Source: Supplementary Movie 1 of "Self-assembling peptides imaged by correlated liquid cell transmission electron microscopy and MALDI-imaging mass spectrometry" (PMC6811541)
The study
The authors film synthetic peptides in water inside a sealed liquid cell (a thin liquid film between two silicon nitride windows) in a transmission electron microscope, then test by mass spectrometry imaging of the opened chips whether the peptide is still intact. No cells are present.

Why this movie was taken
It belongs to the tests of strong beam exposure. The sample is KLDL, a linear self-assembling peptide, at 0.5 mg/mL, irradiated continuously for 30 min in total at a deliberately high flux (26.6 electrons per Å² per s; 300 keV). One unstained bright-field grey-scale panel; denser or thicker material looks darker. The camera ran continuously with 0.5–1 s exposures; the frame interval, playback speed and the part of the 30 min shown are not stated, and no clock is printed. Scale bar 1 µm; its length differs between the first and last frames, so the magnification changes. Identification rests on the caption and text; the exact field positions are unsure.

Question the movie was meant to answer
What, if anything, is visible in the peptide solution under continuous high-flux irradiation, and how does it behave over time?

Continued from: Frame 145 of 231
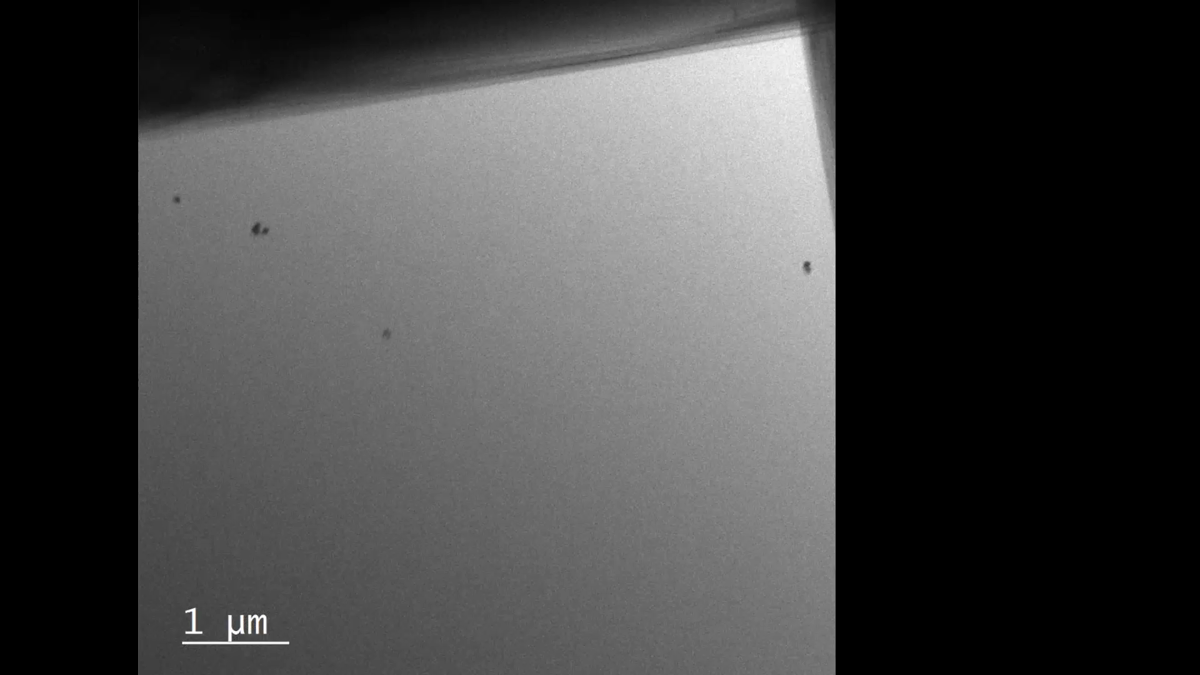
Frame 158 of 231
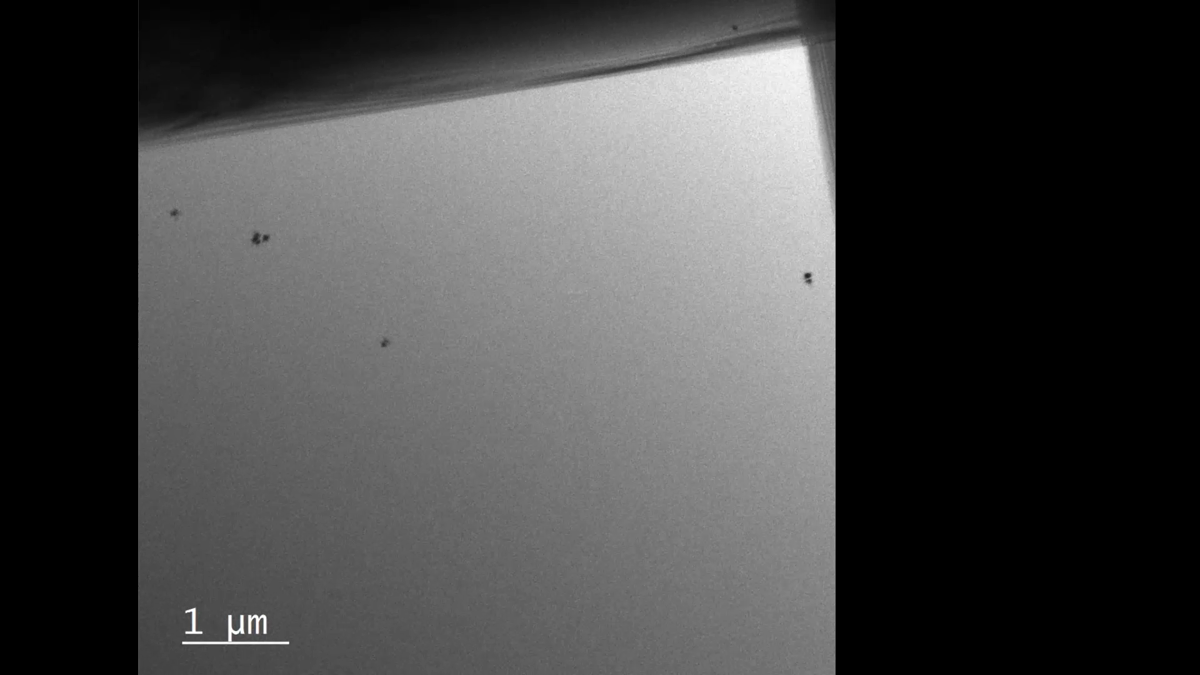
The aggregates stay attached while the stage pauses near the corner, and the individual motion that remains is rocking and turning in place. Sharper focus shows the body near the side border as a larger lobe touching a smaller one, like the cluster, so clumping of smaller units may be how these bodies are built. This doublet rocks: the line joining its lobes leans over by about 15°, holds for a few frames, then returns to nearly upright. The faint body also reorients. Its short outline turns from nearly level to about 50° while its centre creeps some 20–25 nm relative to the cluster, so it is probably loosely held. The outermost body, beyond the two-lobed cluster, moves about 40 nm early on and then holds its new place. Flexible point attachments settling into different positions would explain all three, though the early focus change could contribute to the last.

Otherwise the bodies and window border shift together by roughly 100 nm, mostly at the start. The faint body darkens as focus improves, so I put too much weight on low mass, although it remains paler than the cluster. A speck over the dark border also becomes clearer; its identity is uncertain.

No body grows, dissolves or fuses, and no fibres emerge in the clear solution.

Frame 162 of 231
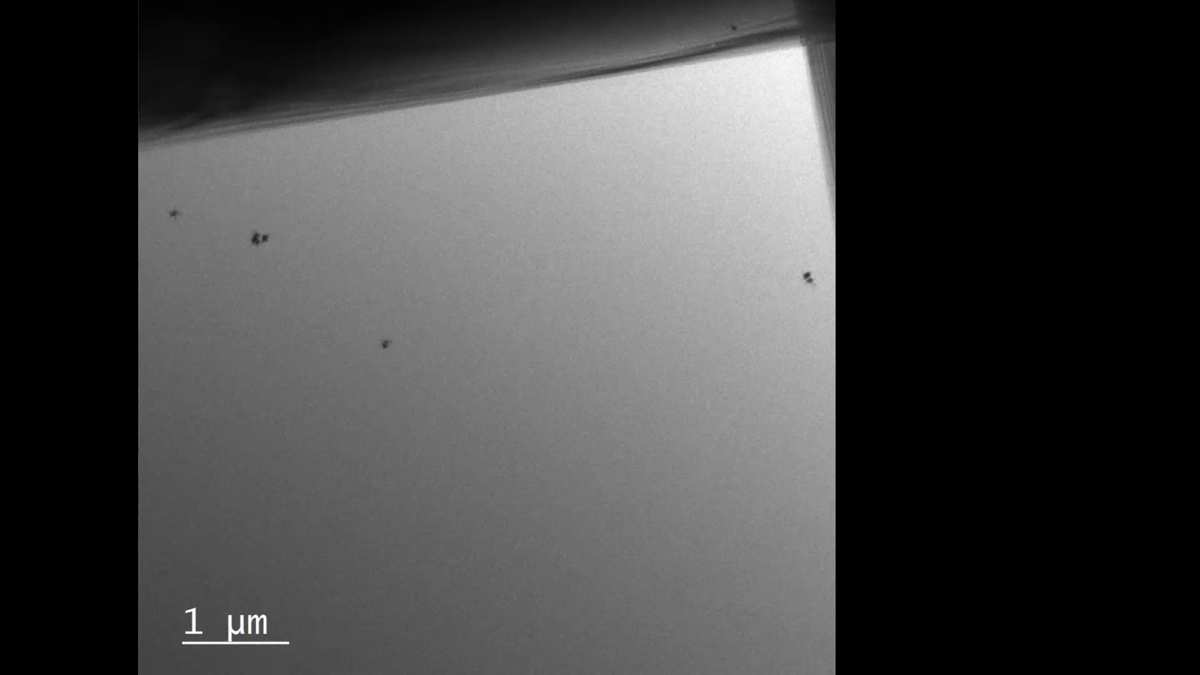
The aggregates near the corner are still attached, and the two-lobed one beside the side border has turned in place. The line joining its lobes goes from nearly upright to tilted by perhaps 20°, while the other bodies, the border and the speck over it stay within about 20 nm. A clump pivoting on a small attachment point would do this, as I suggested for the larger pivoting body. The turn falls across a blank in the recording, so neither its speed nor the dose received meanwhile is known.

Fine spikes now project from this doublet, and the outermost body looks like a small star with several short arms. The arms probably became resolvable through slightly sharper focus, although reorientation could contribute and new fibril growth cannot be excluded. They suggest these sparse bodies share the core-and-arm form seen elsewhere, so the compactness I described in thinly populated areas may partly reflect focus. Neither two-lobed body fuses or separates, and none of the four bodies is lost.

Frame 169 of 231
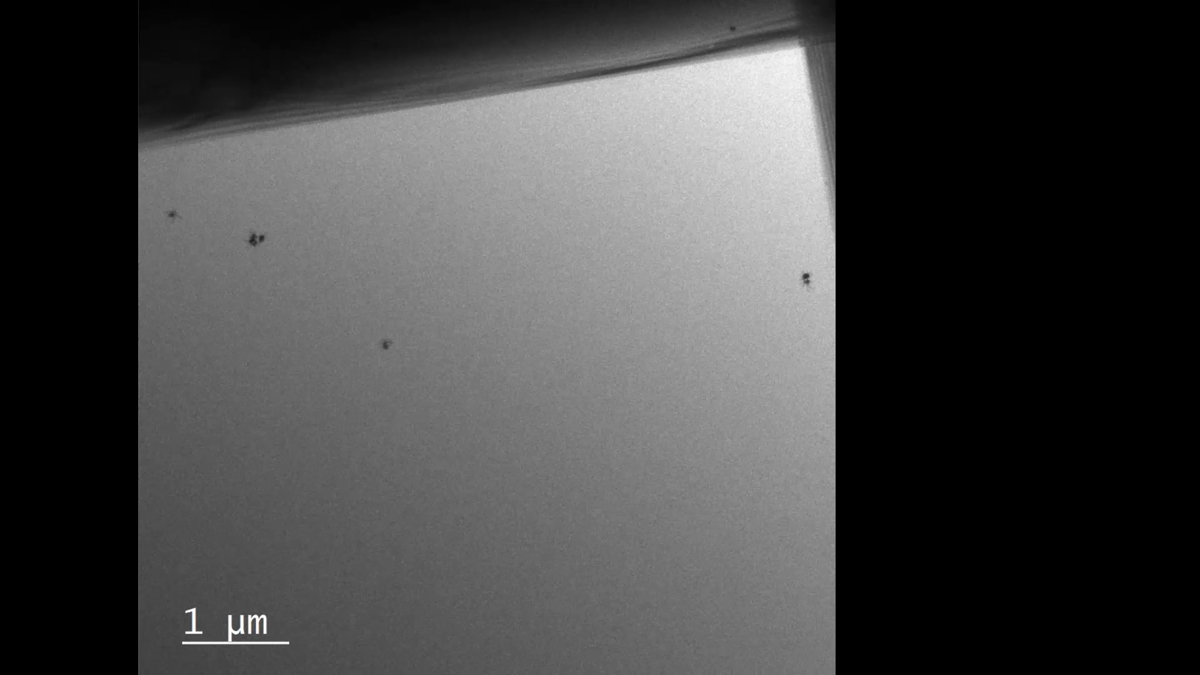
The doublet beside the side border swings back to nearly upright, so its pivot is a reversible rocking on an attachment rather than a one-way change. The roughly 20° tilt is present only in an image held for several frames. The frame straight after it repeats the view from before the blank, so it says nothing about speed; in the fresh views that follow, the lobes are upright and stay so. Thermal kicks could turn a loosely held clump between favoured positions, perhaps helped by beam charging; the lobes neither separate nor merge.

The fainter fourth body is also loosely held. It creeps about 30–40 nm relative to the cluster, while the other three and the window border shift together by about 20–30 nm, and its outline turns by a further 15° or so. A flexible attachment explains both. A position on the opposite window could also account for its persistent faintness, but would not by itself turn it.

Fine spikes are now clearer on the two-lobed cluster, the doublet and the outermost star. Their appearance on all three together fits sharper focus better than growth, although slow fibril extension cannot be excluded. No body is lost or added.

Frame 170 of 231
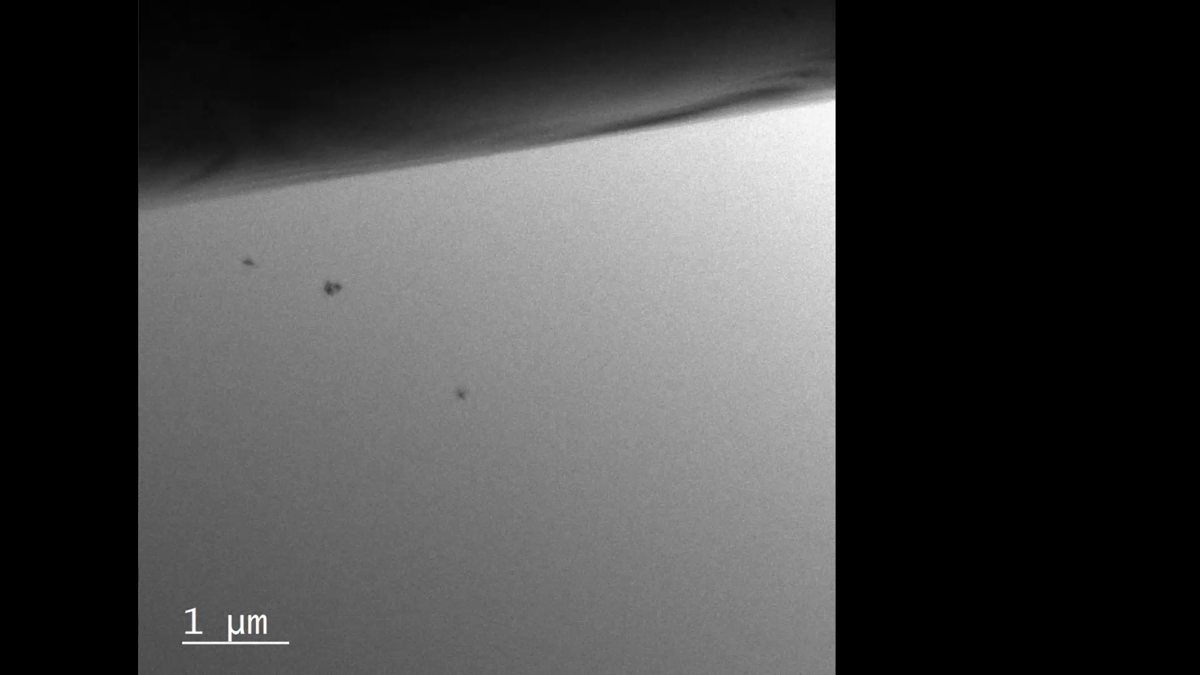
The aggregates stay attached while the stage carries them along, and none visibly changes state. The outermost star, the two-lobed cluster and the fainter body all travel about 0.85 µm together with the window border, keeping their spacings to within roughly 20 nm. The same displacement would carry the doublet beside the side border just beyond the field, so its absence is not dissolution or detachment.

The fine spikes on the star and the cluster have softened, and the star is drawn out roughly along the direction of travel. Stage motion and slight defocus explain this better than sudden loss of peptide arms. The fainter body seems to soften less than the others, which weakly fits a different depth. Its shared travel cannot test that idea, because the stage moves both windows together. The newly exposed liquid on the far side of the star, away from the side border, contains no further resolvable aggregate, in keeping with the sparse deposit here.

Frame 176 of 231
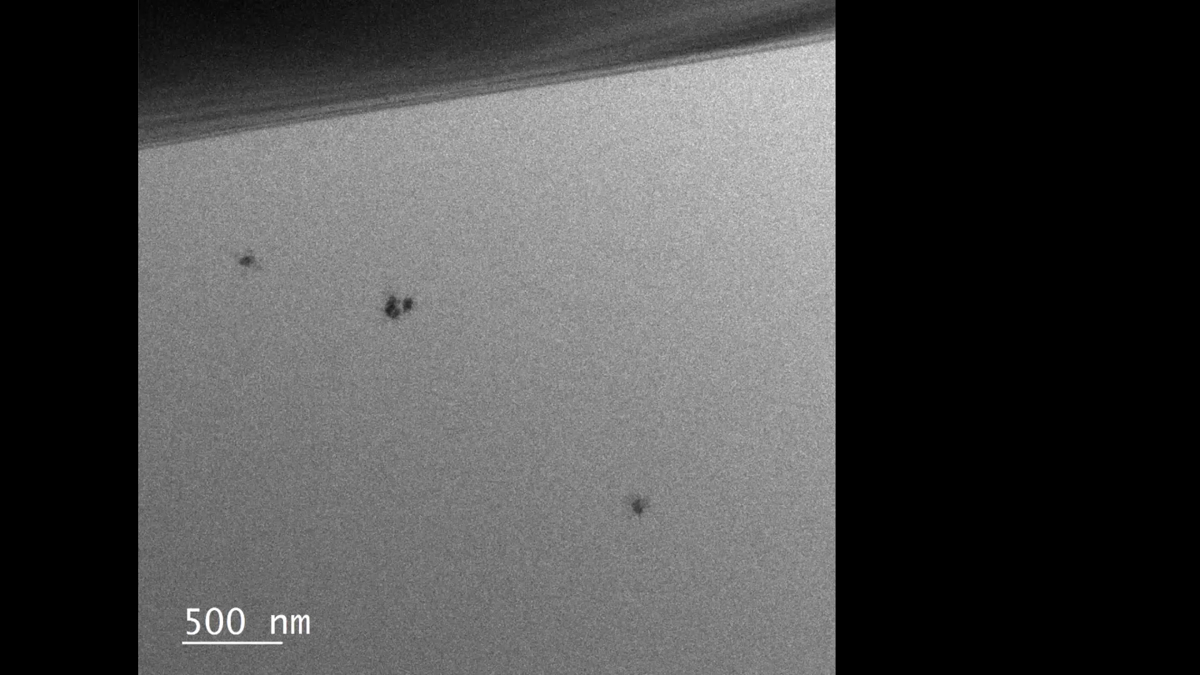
The aggregates hold their arrangement while magnification rises about 1.9-fold in several steps, so their apparent enlargement is not growth. After correcting for scale, the star, the two-lobed cluster and the third body keep their spacings to within about 40 nm. The brief smearing of the star early on clears again, so its arms were never lost.

The closer view resolves more of their construction. The larger lobe of the cluster looks subdivided, with a pale gap separating it from the smaller lobe, so the cluster probably consists of several small units held side by side without fusing. The other two bodies have cores about 70 nm across and short fuzzy projections, perhaps fibril ends, though chemistry remains unproven.

The third body, which I called persistently faint and fuzzy, now looks nearly as sharp and dark as the star, which weakens my opposite-window idea. The solution between them still shows no resolvable fibres, although thin unstained fibrils could stay hidden in the noise.

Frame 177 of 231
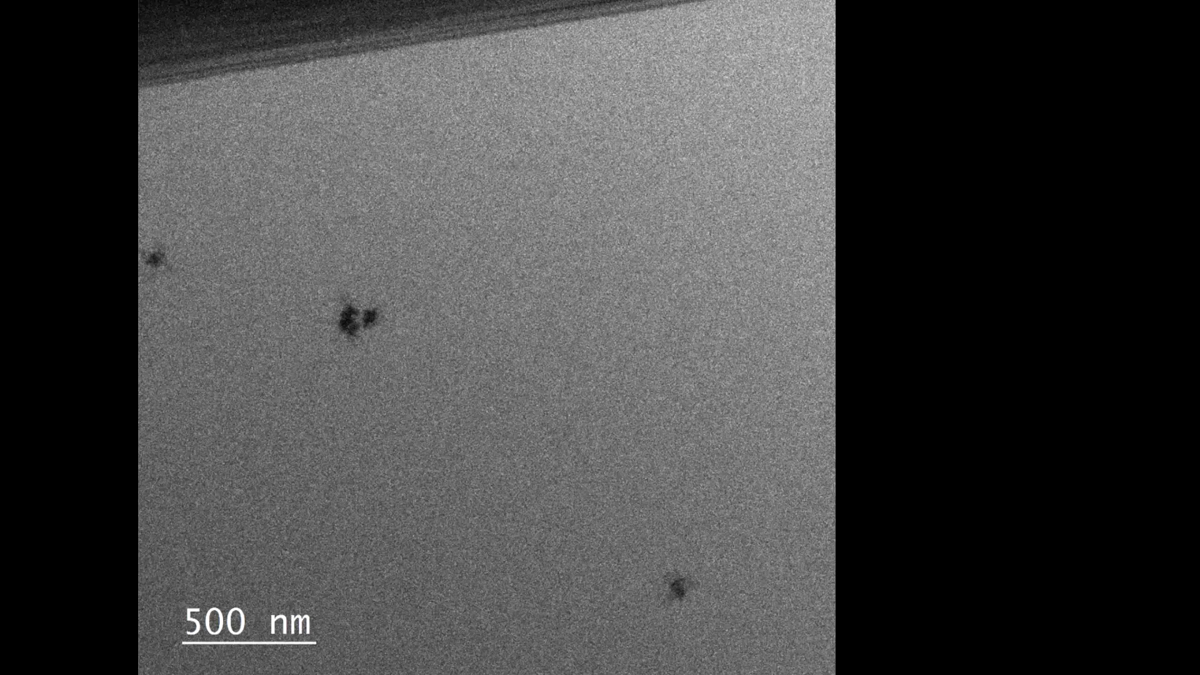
The aggregates keep their size and arrangement as magnification rises a further 1.3-fold, so their larger appearance is again not growth. After scale correction, the star, the two-lobed cluster and the third body keep their spacings of about 0.8 and 1.6 µm to within roughly 10 nm. What remains is a shared offset of about 100 nm that also fits the window border, as expected of bodies on a common support.

The cluster's two lobes stay about 75–80 nm apart at the same angle, so it neither pivots nor fuses here. Its larger lobe, still about 115 nm long, now shows a notched flank and at least two dense parts, strengthening the reading of small units packed together. Weak fringes persist around all three bodies, perhaps short fibril ends, but no long fibres are resolved between them. Stability over one frame step says little about slow damage, and intact outlines do not establish intact peptide.

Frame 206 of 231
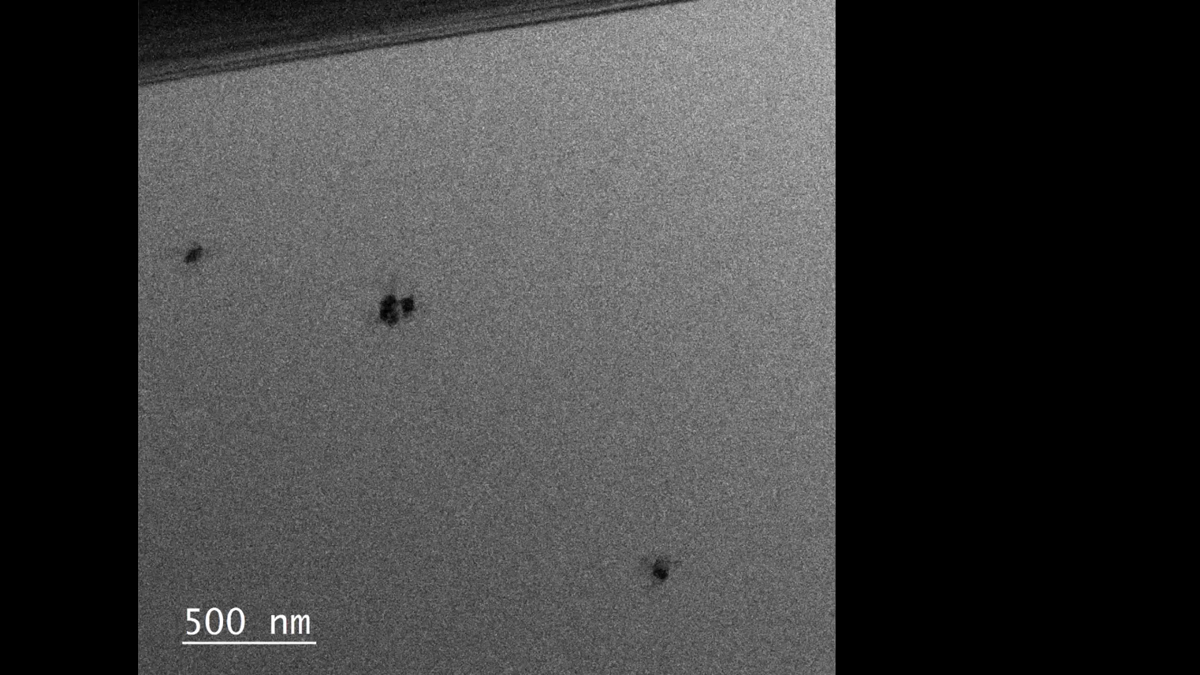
One aggregate has worked loose from its neighbours' pattern and now wanders along or near the window, though it does not escape. This is the body farthest from the border, the one whose attachment already looked loose near the corner. It shifts by about 40 nm at first relative to the two-lobed cluster, then by about 70 nm. A jump of roughly 200 nm follows across a held image, so its speed is unknown, and a partial return of some 50 nm comes after it. It ends about 1.4 µm from the cluster instead of 1.6 µm. The star nearer the border ends at its starting distance from the cluster, about 0.78 µm, after straying outward by some 30 nm and drifting back, so the stage did not cause the large excursion. A weak or partly broken attachment, a long flexible tether, or repeated unsticking and resticking could explain it. Thermal kicks, and perhaps beam charging or bond damage, could drive the motion. On other nanoparticles, silicon nitride windows can act as a patchwork of trapping sites that holds particles intermittently [PMC13235647].

The mover's fuzzy arms rearrange as it wanders. The cluster's lobes draw slightly closer, from about 77 to 69 nm between centres, but a pale gap remains and they do not fuse. A faint projection roughly 100 nm long is repeatedly visible above its larger lobe later on. It may be a fibril coming into view, but growth is unproven.

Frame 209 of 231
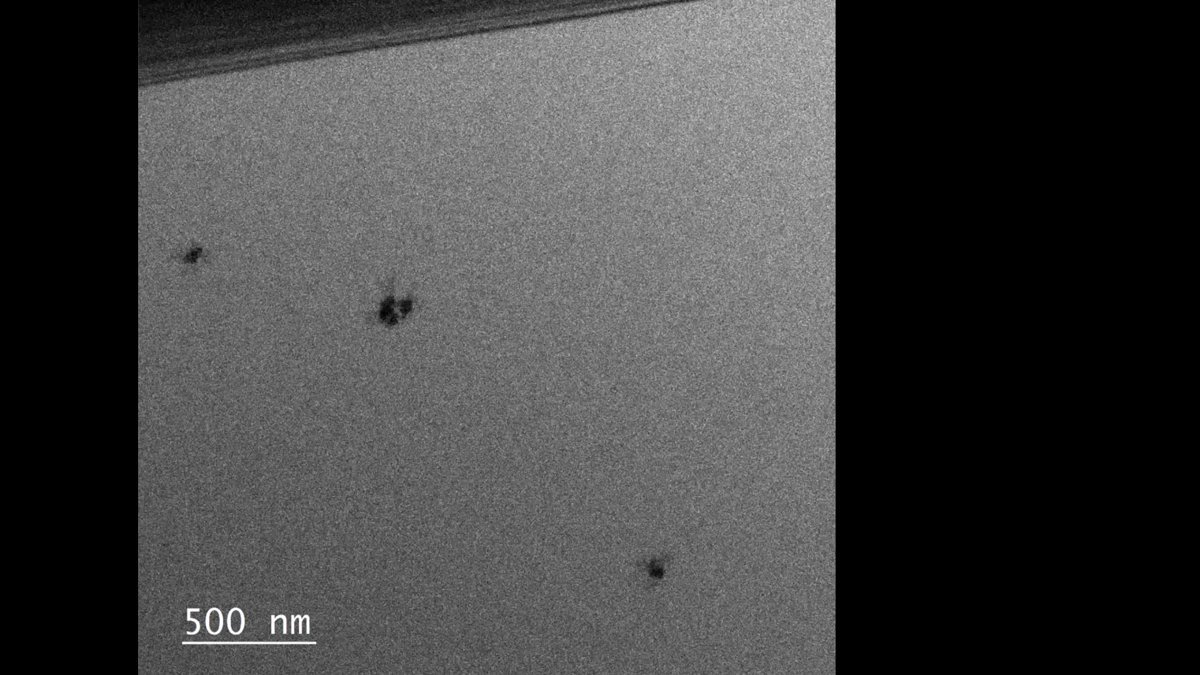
The wandering aggregate has nearly come to rest, so its motion looks intermittent: large excursions earlier, now only a small step. It moves about 15 nm toward the cluster midway through the interval and then stays, while the cluster, the star and the window border hold within a few nanometres. This pause favours repeated unsticking and resticking, or a tether caught in one position, over continuous free wandering, though four frames are too few to decide.

The mover's short arms keep changing outline with no net gain. The cluster's smaller lobe goes from compact to more angular and leans slightly toward the larger one, bringing their centres from about 69 to 64 nm apart and continuing the slow approach seen before. A pale gap still separates them, so tilting or settling on a soft contact is likelier than fusion. The faint projection above the larger lobe persists in place, which makes a real fibril or arm more plausible than noise, but it does not clearly lengthen. No aggregate grows, dissolves or joins under the continued beam.

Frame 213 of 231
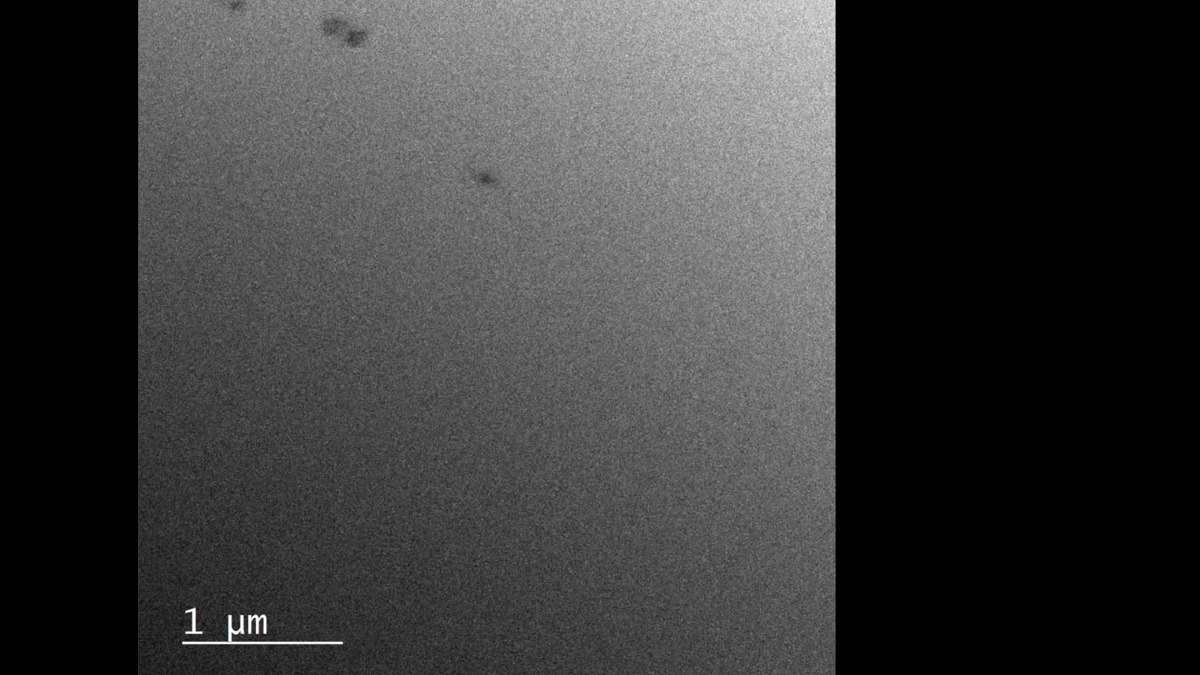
The wandering aggregate stays at rest, and the group now travels as one pattern while magnification falls and the stage moves, so the smaller bodies have not dissolved. The ratio of the mover–cluster distance to the star–cluster distance holds within a few percent, which supports the reading of intermittent sticking. In the current frame both distances appear roughly 9% short by the scale bar. Because both shrink alike, an imaging-scale error, perhaps linked to the large focus change, is likelier than real contraction.

The cluster's lobes now look pale and farther apart, but the mover is drawn out in a similar direction, so motion or defocus explains this better than separation. The spikes and the faint projection are lost to the same softening.

The liquid darkens away from the border, again fitting a thickening film between bulged windows, though illumination could contribute. No other aggregate is resolved there, but small or pale ones could be hidden.

